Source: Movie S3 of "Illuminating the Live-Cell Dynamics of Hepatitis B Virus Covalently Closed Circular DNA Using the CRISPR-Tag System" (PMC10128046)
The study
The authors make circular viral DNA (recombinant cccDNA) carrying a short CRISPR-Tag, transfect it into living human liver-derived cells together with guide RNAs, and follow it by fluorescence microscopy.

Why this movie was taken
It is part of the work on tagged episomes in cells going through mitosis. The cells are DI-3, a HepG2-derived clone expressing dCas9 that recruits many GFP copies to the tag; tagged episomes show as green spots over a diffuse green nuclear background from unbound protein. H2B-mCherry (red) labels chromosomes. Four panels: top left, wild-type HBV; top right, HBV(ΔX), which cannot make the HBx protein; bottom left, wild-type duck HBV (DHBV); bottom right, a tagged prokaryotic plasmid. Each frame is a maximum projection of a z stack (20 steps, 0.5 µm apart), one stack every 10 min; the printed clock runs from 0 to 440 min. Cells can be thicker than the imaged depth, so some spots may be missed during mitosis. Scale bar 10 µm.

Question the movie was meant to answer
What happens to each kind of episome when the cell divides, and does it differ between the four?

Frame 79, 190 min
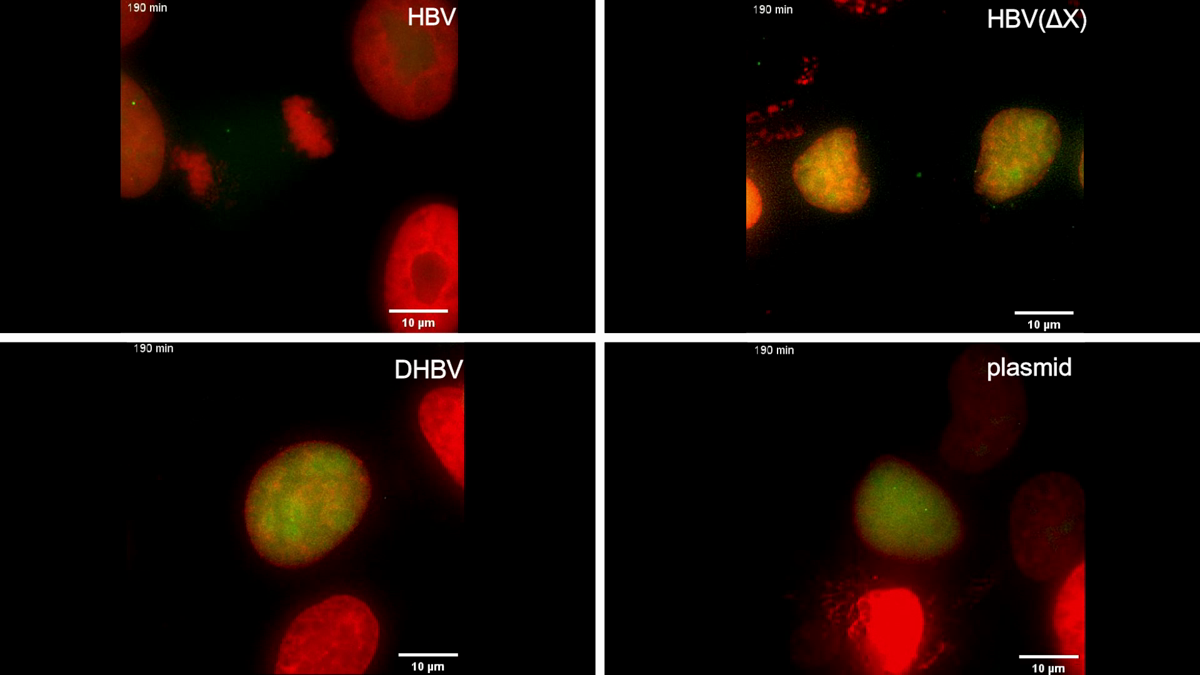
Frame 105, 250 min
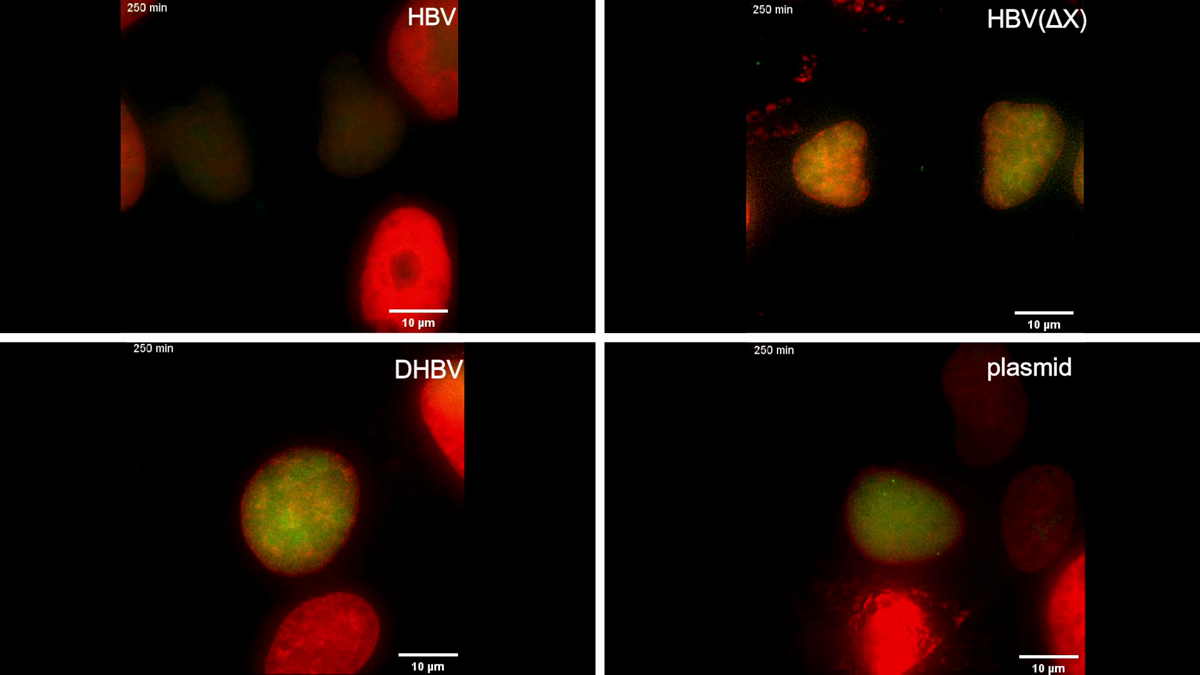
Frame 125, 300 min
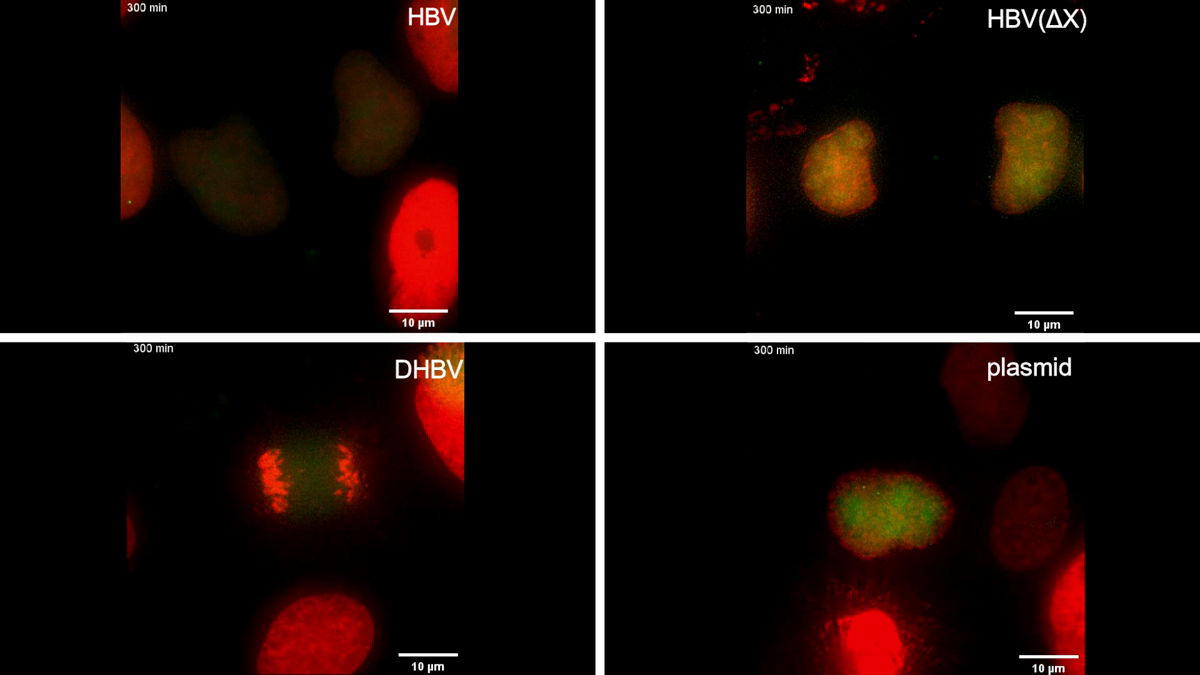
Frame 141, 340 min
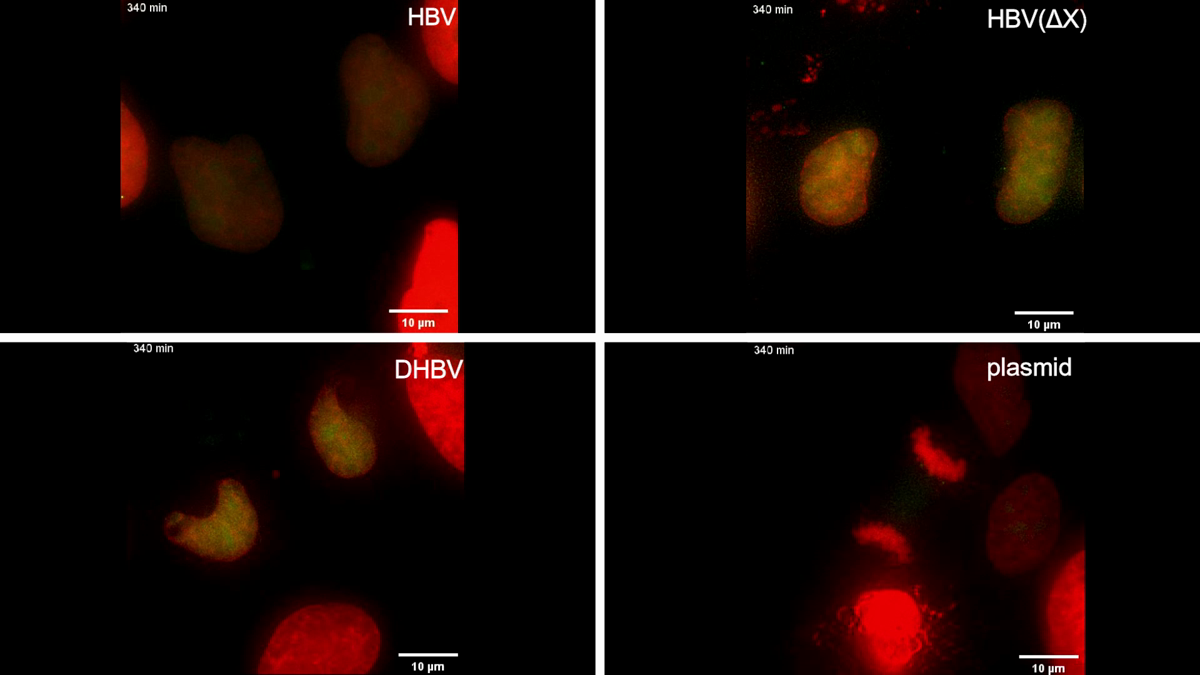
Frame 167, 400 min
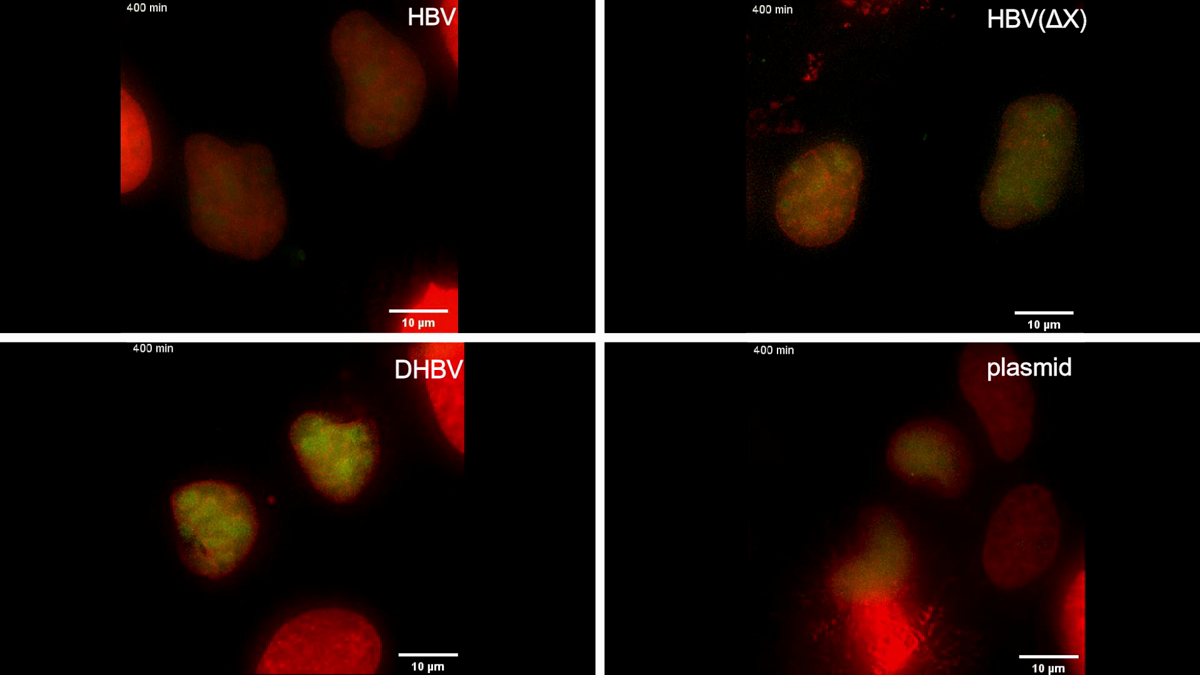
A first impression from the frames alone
Episomes left outside the chromosomes do not wander off but stay within about 1-2.5 µm of the rebuilt nucleus. Seen in frames (by my notes): after nuclear import resumed, one HBV(ΔX) spot kept appearing at or just outside the same nuclear edge from about 170 to 340 min, and a plasmid spot stayed at its nuclear rim from 350 to 410 min. The nuclei reshaped during this time. Established: large DNA diffuses poorly in cytoplasm, and in other cells transfected plasmid can be wrapped in ER-derived membrane. Inference: the circles may be held by perinuclear ER, the outer nuclear membrane or a centrosome-linked compartment, so they are neither free nor inside. Crowding alone is the main alternative, and identity between 10 min stacks is assumed.

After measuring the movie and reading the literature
Viral DNA lingers beside, then over, new nucleus
In one of the two daughter cells claimed to show it, a spot of tagged hepatitis B DNA lay beside the new nucleus for nearly three hours and a spot then appeared over or inside that nucleus, which shows nearness but does not show that the DNA is held there.

Attachment of these DNA circles to the nucleus cannot be tested in this movie, because there is no membrane or centrosome marker, no depth and only one stack per 10 min. What can be tested is nearness, and it holds clearly in one of the two daughter cells named.

In the HBV(ΔX) right daughter a green spot lies at the left nuclear margin in 17 of 18 stacks from 180 to 350 min, 15 of 17 within 2.5 µm. Strong peaks occur in 15 of 17 stacks, against 0 of 17 in the sister and 2 of 62 elsewhere; a weaker threshold also fires in 9 of 17 sister stacks. Five positions fall just inside one edge estimate. The plasmid spot hugs the green edge but is inside the H2B outline in all 7 stacks, so 'outside' is unproven, and it is not reliably seen after 410 min.

Being near is not being held. About two thirds of early visible cytoplasm is within 2.5 µm. Steps relative to the nucleus (1.8 µm) are no smaller than in the image (1.7 µm), although the nucleus moved little. A free-walk model is ambiguous: if the spot can overlap the edge, its closeness is ordinary (19-42% of runs); if it cannot, the closeness is unusual at the measured step (under 1%). Weak confinement is therefore not excluded.

The first reader stopped too early. From 360 min a spot is 1.3-4.5 µm inside the outline and the margin is empty. Interior peaks occur in 8 of 9 late stacks, 0 of 16 earlier ones and 6 of 106 in other nuclei. Entry, sliding over the surface and a new focus all remain possible. The last is real elsewhere: in Movie S1 spots appear over a daughter nucleus late, with no margin spot that I could see first.

A long-lasting margin spot repeated in 0 of 3 divisions in two other movies, by eye; one published panel arrows a place just outside a nucleus.

The paper reports loss, no metaphase attachment and random partition, and arrows the interior ΔX spot, but measures no distance. The nearest opened papers show plasmid near the reforming envelope and nuclear foci moved to ER-wrapped cytoplasmic containers at mitosis. New here is one ΔX spot's path in one cell.

Verdict: real nearness in one daughter, doubtful in the other, tether not shown.

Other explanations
1. Tether to perinuclear ER, outer nuclear membrane or centrosome (about 20%). For: 17 stacks on one side, small mean distance under the strict walk, membrane-wrapped plasmid elsewhere. Against: steps relative to the nucleus are not reduced, excursions to 3.7 µm, margin empty from 360 min. The 60 degree angular range is ordinary: 74-83% of free walks vary less.

2. Spot at, under or inside the nuclear surface, with the edge mis-drawn by clipping (about 20% for ΔX; about 50% for plasmid). For: 5 of 17 ΔX positions inside the edge; 7 of 7 plasmid positions inside H2B. Against for ΔX: local background of only 0-5 grey levels at 200-230 and 300-310 min.

3. More than one spot stitched together (at least one swap about 35%; overlaps the others). For: 10 min gaps, 3-5 µm jumps, two spots at 150-190 min, and in Movie S1 spots newly appear over a nucleus without a visible margin spot first. Against: exact handover at 350-360 min.

4. Debris or noise (about 5%). For: sister 9 of 17 at the weak threshold, granules in neighbours. Against: 15 of 17 against 0 of 17 at the strong threshold.

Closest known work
Nearest: PMC8776997 (opened), HeLa with LacO plasmid. Same: plasmid puncta near telophase chromosomes, in cytoplasmic double-membrane circles, sandwiched, fused to the envelope or inside. Differs: lipofected incoming plasmid, EM and markers, telophase.

PMC10559310 (opened). Same: 13 of 15 inner-nucleoplasmic foci were sorted to cytoplasm at mitosis and persist, ER-wrapped. Differs: large clusters; in long-term imaging cytoplasmic foci were never seen to enter the nucleus, against the literal ΔX track.

PMC10127671 (abstract only): HBV capsids, not DNA, leave the nucleus at division.

Left as new: only that one tagged HBV(ΔX) spot lay near a G1 nuclear edge for about 170 min and a spot then appeared over that nucleus. No search hit reported this.

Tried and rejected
Pure noise: rejected at the strong threshold only. Tether by co-movement: no support, low power. Random-walk null: the first version barred overlap and made passive motion look unlikely (0.4-0.7% for the mean); allowing overlap removed the conflict, so the result depends on that choice. Hidden interior spot before 350 min: none above z 5.1 at 280-350 or 5.9 at 200-350. Plasmid green segmentation fails at 350-360 min, so red only. WT left daughter: spot overlaps the nucleus at 200-220 min, then not seen; uninformative. My first reading of Movie S1 at high gain missed late nuclear spots.

